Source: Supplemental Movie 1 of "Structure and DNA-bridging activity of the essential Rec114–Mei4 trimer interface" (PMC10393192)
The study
The authors examine the structure and DNA binding of a minimal complex made of the C terminus of Rec114 and the N terminus of Mei4, budding yeast proteins needed to make meiotic DNA double-strand breaks. All components are purified; there are no cells.

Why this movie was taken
It belongs to the single-molecule experiments combining optical traps with scanning confocal microscopy. Two streptavidin-coated polystyrene beads (4.89 µm, the large round objects) are held in traps and joined by two or more biotinylated phage λ DNA molecules. They are moved into a channel containing 20 nM of the complex, a mixture of unlabelled and LD650-labelled protein, with flow on. DNA is stained with SYTOX Orange (5 nM). The paper text does not say which display colour is DNA and which is protein, so the colours are uncertain. Single view; printed clock 00:00 to 00:31 (apparently min:s), 12 frames, roughly 3 s apart if evenly spaced. Scale bar 2 µm.

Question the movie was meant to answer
Does the complex bind to DNA molecules held between two beads, where, and does the arrangement of the DNA change over time?

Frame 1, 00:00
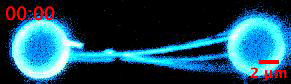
Several λ DNA molecules, each about 16.5 µm at full length, are held between two beads by biotin–streptavidin links, forming a cell-free test of how part of the meiotic break machinery handles DNA. In yeast, Rec114 and Mei4 work with Mer2 to support Spo11 in cutting chromosomes. Earlier work showed that full-length Rec114–Mei4 contains two Rec114 per Mei4 and forms condensates on DNA. Here only the Rec114 C terminus and Mei4 N terminus are present, so the experiment asks whether this small core can bind DNA and perhaps hold two duplexes together.

At the start, the DNAs run close together or overlap near one bead, then diverge into at least two distinct strands toward the other. One strand is sharp and probably fairly taut; a diffuse band below the lower strand suggests slack DNA fluctuating in the flow during the scan. A short bright stub on the first bead may be DNA tethered at one end only.

A small bright bump lies near where the strands part. It could be bound complex, compacted DNA or simply a crossing. No separate protein signal is distinguishable, so the frame establishes neither binding nor bridging; the close strands could equally reflect neighbouring attachment points, crossing or flow.

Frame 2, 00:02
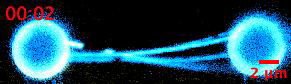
Labelled Rec114–Mei4 core complex is probably just starting to arrive. A very faint speckle appears in solution beside the lower DNA but not yet beside the upper DNA. As the scan records one side of the field before the other, this looks like protein entering near the end of this scan rather than sitting on one side. The DNA itself has gained no second signal, so the arrangement seen so far owes nothing visible to protein.

That arrangement holds: the strands part at the same place and the small bump beside the fork stays put. The fork behaves like a node. The lower DNA is blurred on both sides of it, probably because slack DNA moves faster than the scan can follow, but it narrows where it meets the other strand. Two DNAs wrapped around each other, or a crossing held by tension and steady flow, would restrict it like this. Bridging by Rec114–Mei4 would be better supported by a junction that lengthened or moved while protein signal built up there.

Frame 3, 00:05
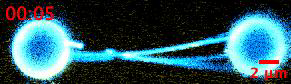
The labelled Rec114–Mei4 core complex reaches the DNA and binds. A second, speckled signal now fills the solution, and in the same three seconds that signal appears on the DNA. It is strongest at the junction, where it roughly doubles over the stain-only level, and it also runs along the upper DNA. The SYTOX Orange signal is not brightening, and the short stub on the first bead, already strong, hardly changes, so extra stain is a poor explanation. The stretch shared by the DNAs between the first bead and the bump gains little.

On the upper DNA, a distinct focus stands about two-thirds of the way from the junction to the far bead, probably a small cluster of complexes; how long it stays cannot be told from one frame.

The lower DNAs are also starting to come together. Just beyond the junction their blurred band is about a fifth narrower, and the point where they split has moved nearly a micrometre toward the far bead, although beyond it they still fan out widely. Closing that begins beside the junction as protein arrives is what bridging between duplexes would produce. A change in flow could also quieten slack DNA and is not excluded.

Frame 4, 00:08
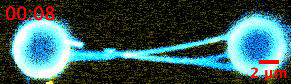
The slack lower DNAs come together over most of their length as the Rec114–Mei4 core complex keeps building up around and on them. The band that was about 1.4 µm broad in the first scans is now about 0.7 µm wide along most of its length. The place where it resolves into two strands has moved about 1.5 µm closer to the far bead in three seconds, leaving a short split beside the bead. At least three DNAs therefore span the beads.

Protein signal on these lower DNAs rises in the same interval. Complexes binding two duplexes at once could do this: each new bridge would hold neighbouring DNA close, suppress its fluctuations and favour the next bridge, like a zipper, and the advance of the split away from the junction fits that. The beads stay the same distance apart to within about 0.1 µm, so pulling the tethers straight is not an obvious cause. Steadier flow could still narrow the band, so bridging is likely rather than proven.

The junction stays loaded with protein, and the main fork beyond it has moved by too little to call. On the upper DNA, the focus is gone from its earlier place, and a new bright patch lies about 2 µm nearer the far bead. Either the cluster moved along the DNA or one was lost and another bound.

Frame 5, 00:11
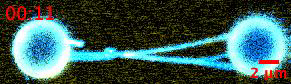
The DNA arrangement has largely settled with the Rec114–Mei4 core complex bound. The lower DNAs keep the narrow profile they took on three seconds ago, so that narrowing was more than a momentary fluctuation, and the fork beyond the junction has hardly moved.

The two lower strands still split about a micrometre short of the far bead, with the gap as open as before. If complexes are bridging these duplexes, the closure has stopped there. DNA splayed between separate attachment points resists closing more steeply as the remaining length shortens, so a few more bridges may not pay for the bending and stretching. The bridging reading therefore predicts a stable Y beside the bead, which is what remains, although steady flow could also hold it.

The speckle in solution is still slightly denser, consistent with labelled protein arriving. The junction keeps the protein signal it gained when protein arrived, without further growth, as if the sites available where duplexes meet filled within seconds. The bump beside the fork was equally prominent before protein arrived and is mainly dense DNA. On the upper DNA the signal is spread along the strand, with no sharp focus this time.

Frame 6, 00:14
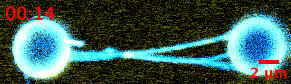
The DNA network closes slightly at the main fork. The upper and lower DNAs now stay together a little farther toward the far bead before a clear gap opens, by less than half a micrometre. That is the direction expected if Rec114–Mei4 core complexes were adding bridges at the junction, where the duplexes are already close enough for one complex to reach both. But the shift is close to the blur of the strands, so it needs to persist or grow.

The protein signal now also rises on the stretch the DNAs share between the first bead and the bump, which had gained little when protein arrived. Complexes are therefore still loading, more slowly there than at the junction or on the upper DNA. The strands in that stretch are blurred across a wide band, so they may meet too briefly for one complex to hold two of them; slower access or moving DNA diluting the signal are alternatives.

A bright patch lies on the upper DNA about 2 µm from the far bead, against a more continuous coating. The two lower DNAs still splay apart just before that bead, so no closure shows there.

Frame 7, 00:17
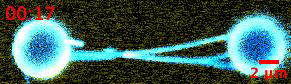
The DNA network barely changes over these three seconds. The slight closing at the main fork has persisted but not clearly grown: the upper and lower DNAs still separate at about the same place. That makes a momentary fluctuation less likely, but if Rec114–Mei4 core complexes are zipping the duplexes there, they are advancing very slowly or have stalled. Resistance would be expected, because each further bridge must pull together DNAs anchored well apart on the far bead.

The two lower DNAs look less cleanly separated just before that bead, with signal partly filling the gap. Early bridging between them could do this, but so could one slack strand moving during the scan, and a single frame cannot decide.

The bump beside the fork is still in place. Bound protein continues to mark the junction strongly and coats the upper and lower DNAs more thinly, with no gain at the junction. Binding has therefore become a steady state there, and what remains inferred is whether the bound complexes are physically linking one duplex to another.

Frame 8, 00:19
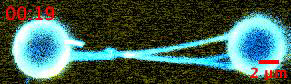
The DNA network makes no further progress toward zipping in this interval, but it does not relax either. The gap between the upper and lower DNAs opens at about the same place as three and six seconds ago, still slightly farther from the junction than at 11 seconds. The small closing has thus lasted through three scans, which suits a few added bridges that have stalled better than a single random flex, though a small change in flow or attachment would also last.

The protein signal at the junction is unmoved and no stronger, so the Rec114–Mei4 core complexes there have neither spread along both arms as a dense zone nor been lost. Something still holds the duplexes together, whether bridges, a wrap or a crossing under tension; bound protein shows that bridges are possible there, but not that they carry the load.

The bump beside the fork keeps its place and height, so it is a stable piece of DNA structure rather than a growing protein cluster. Near the far bead, the two lower DNAs remain splayed with a partly filled gap. If complexes are bridging them, the bridges are not overcoming the spread between attachment points.

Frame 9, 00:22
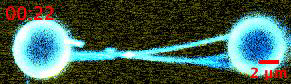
The DNA network holds its overall arrangement, with the junction still in place and no zipping toward the far bead. The junction's protein-marked stretch keeps about the same length and strength, so there is no sign that Rec114–Mei4 core complexes are compacting the crossing into a tighter cluster. A condensate feeding on dissolved complex would be expected to keep growing; here the junction reached its level within seconds of protein arrival and has stayed there, although the display is close to its maximum and could hide slow growth in the centre.

Near the far bead, the gap between the two lower DNAs is now filled by a dim, fan-shaped haze rather than a sharp merged line. A slack strand sweeping between its neighbours during the scan explains this better than bridging, which should narrow and steady them. This weakens the early-bridging reading offered at 17 seconds. Farther from the bead the lower DNAs remain one narrow band, so the loosening is confined to the last micrometre or two. The bump is unchanged.

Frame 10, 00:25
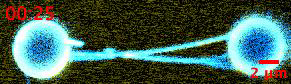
The DNA network again shows no lasting rearrangement, while the Rec114–Mei4 core complex goes on accumulating slowly on the strands. The upper DNA now carries a brighter patch some 2–3 µm from the far bead, and the shared stretch near the first bead has gained signal too, although its share of the junction's brightness remains modest. Loading therefore continues where DNA was thinly covered, whereas the junction stays level. That fits sites where duplexes meet filling first and the rest later, though the near-saturated display at the junction would conceal a further rise.

The upper and lower DNAs still separate at about the same place, so the junction neither zips forward clearly nor comes apart. A few stable bridges could hold it there, as could a wrap or crossing.

Near the far bead, the lower DNAs still end in a dim fan, so at least one strand probably remains free to move there. The narrow part of the lower band is undisturbed.

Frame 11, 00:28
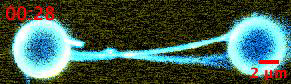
The lowest DNA loses its defined course near the far bead, while the junction still holds. Its signal over the last micrometre before the bead falls by about half, and the dim fan now begins farther from the bead. The strand has probably gone slacker and is sweeping through the scan, or its attachment there has shifted or given way. Stable bridges between the lower DNAs should have kept this end together, so any Rec114–Mei4 core complexes there are too few or too short-lived to do so.

The upper DNA bows slightly toward the lower ones, the lower bundle rises toward it, and the gap between them opens a few tenths of a micrometre farther from the junction. Bridging would draw them together, but loss of tension in the lowest strand would also let the bundle rise, so the change does not isolate zipping.

Bound complex is plain on the upper DNA, where a bright stretch lies a little more than 3 µm from the far bead, and a small bright spot now sits on the bump. The bump was dense DNA before protein came, so complex is probably collecting on a place where DNA is already crowded.

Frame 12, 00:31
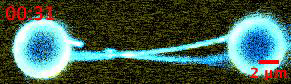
The lower DNAs have drawn into a narrow band again over most of their length, and the dim fan is confined to the last two micrometres beside the far bead. The recovery is only partial. The lowest strand's old course next to the bead stays about half as bright as before 28 seconds, so it has probably remained slack, shifted or come loose there. The bundle now follows the higher attachment, which by itself brings it closer to the upper DNA.

The upper and lower DNAs are indeed a little nearer to each other toward the far bead, while the fork opens where it did three seconds ago. Part of this is therefore likely to be mechanical, and no later frame can test whether more zipping follows.

The junction has persisted through the whole movie. It existed before protein arrived, so a wrap or crossing made it; the Rec114–Mei4 core complex then bound there within seconds and may now help hold it. The upper DNA remains coated, with bright patches about 3 µm from the far bead and close beside it, so binding is not confined to the junction. How much of the arrangement depends on that protein cannot be read from these frames alone.

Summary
Rec114–Mei4 forms part of the machinery that helps Spo11 cut meiotic chromosomes. This cell-free test asks whether its small Rec114 C-terminal–Mei4 N-terminal core can bind λ DNAs and hold them together. At 00:00, before any second signal appeared, the DNAs already met at a junction, and slack lower DNA fluctuated widely. Labelled complex began to enter at about 00:02. By 00:05 it was on the DNA, most strongly at the junction and also along the upper strand. Between 00:02 and 00:08 the lower DNAs closed from the junction side outward: their band halved in width and their split moved about 2.5 µm toward the far bead, stopping about a micrometre short of it. Signal on the stretch near the first bead rose more slowly, mainly from 00:14. The main fork crept forward by about a micrometre overall. At 00:28 the lowest strand lost its defined course beside the far bead and did not regain it.

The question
The movie shows binding. The second signal rose on the DNA within about three seconds of entering the solution, while the DNA stain did not brighten and the already bright stub hardly changed. It marked the junction, the upper and lower strands and, later, the shared stretch, with patches on the upper DNA. The arrangement also changed with binding: the slack lower DNAs drew together and mostly stayed so. Bridging is the likeliest cause, because the closure advanced from the junction and the beads stayed the same distance apart to within about 0.1 µm. It is not proven. The crossing existed beforehand, steadier flow could narrow slack DNA, no force is reported, and no protein-free version of this tether is shown. The later approach of upper and lower DNA (00:28–00:31) may partly reflect the loosened lowest strand.

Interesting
1. The complex may prefer places where duplexes run together. The junction filled first, within seconds, and then stayed level. In a companion movie of the same paper, a thin, apparently single DNA in an equally speckled solution gained no signal over 80 s, and in a four-bead movie the signal spread along two arms but not the other two. The exact conditions of those movies are not stated here. In the four-bead case the signal moved inward from near the beads, so side-by-side DNA may matter more than a crossing as such. Confidence is moderate. Separate channels and tethers with one, then two, counted DNAs would test it.

2. Closure stopped a fixed short distance from the far bead. Bridges that pay a rising cost for bending and stretching DNA toward separate attachment points would stall there. Confidence is low to moderate. Force recording, with and without protein, followed by relaxing and pulling the DNAs, would show whether bridges resist separation.

3. Bound complex formed a coating with patches rather than one steadily growing cluster over 31 seconds. Later work reports that the minimal yeast trimerization domain is sufficient for condensates (PMC10168363), so the missing regions are not strictly required; at 20 nM and under this geometry, clusters may simply be limited by protein supply, time or DNA tension. Confidence is low, and near-saturated display at the junction could hide growth. Longer movies at several concentrations and tensions would test it.

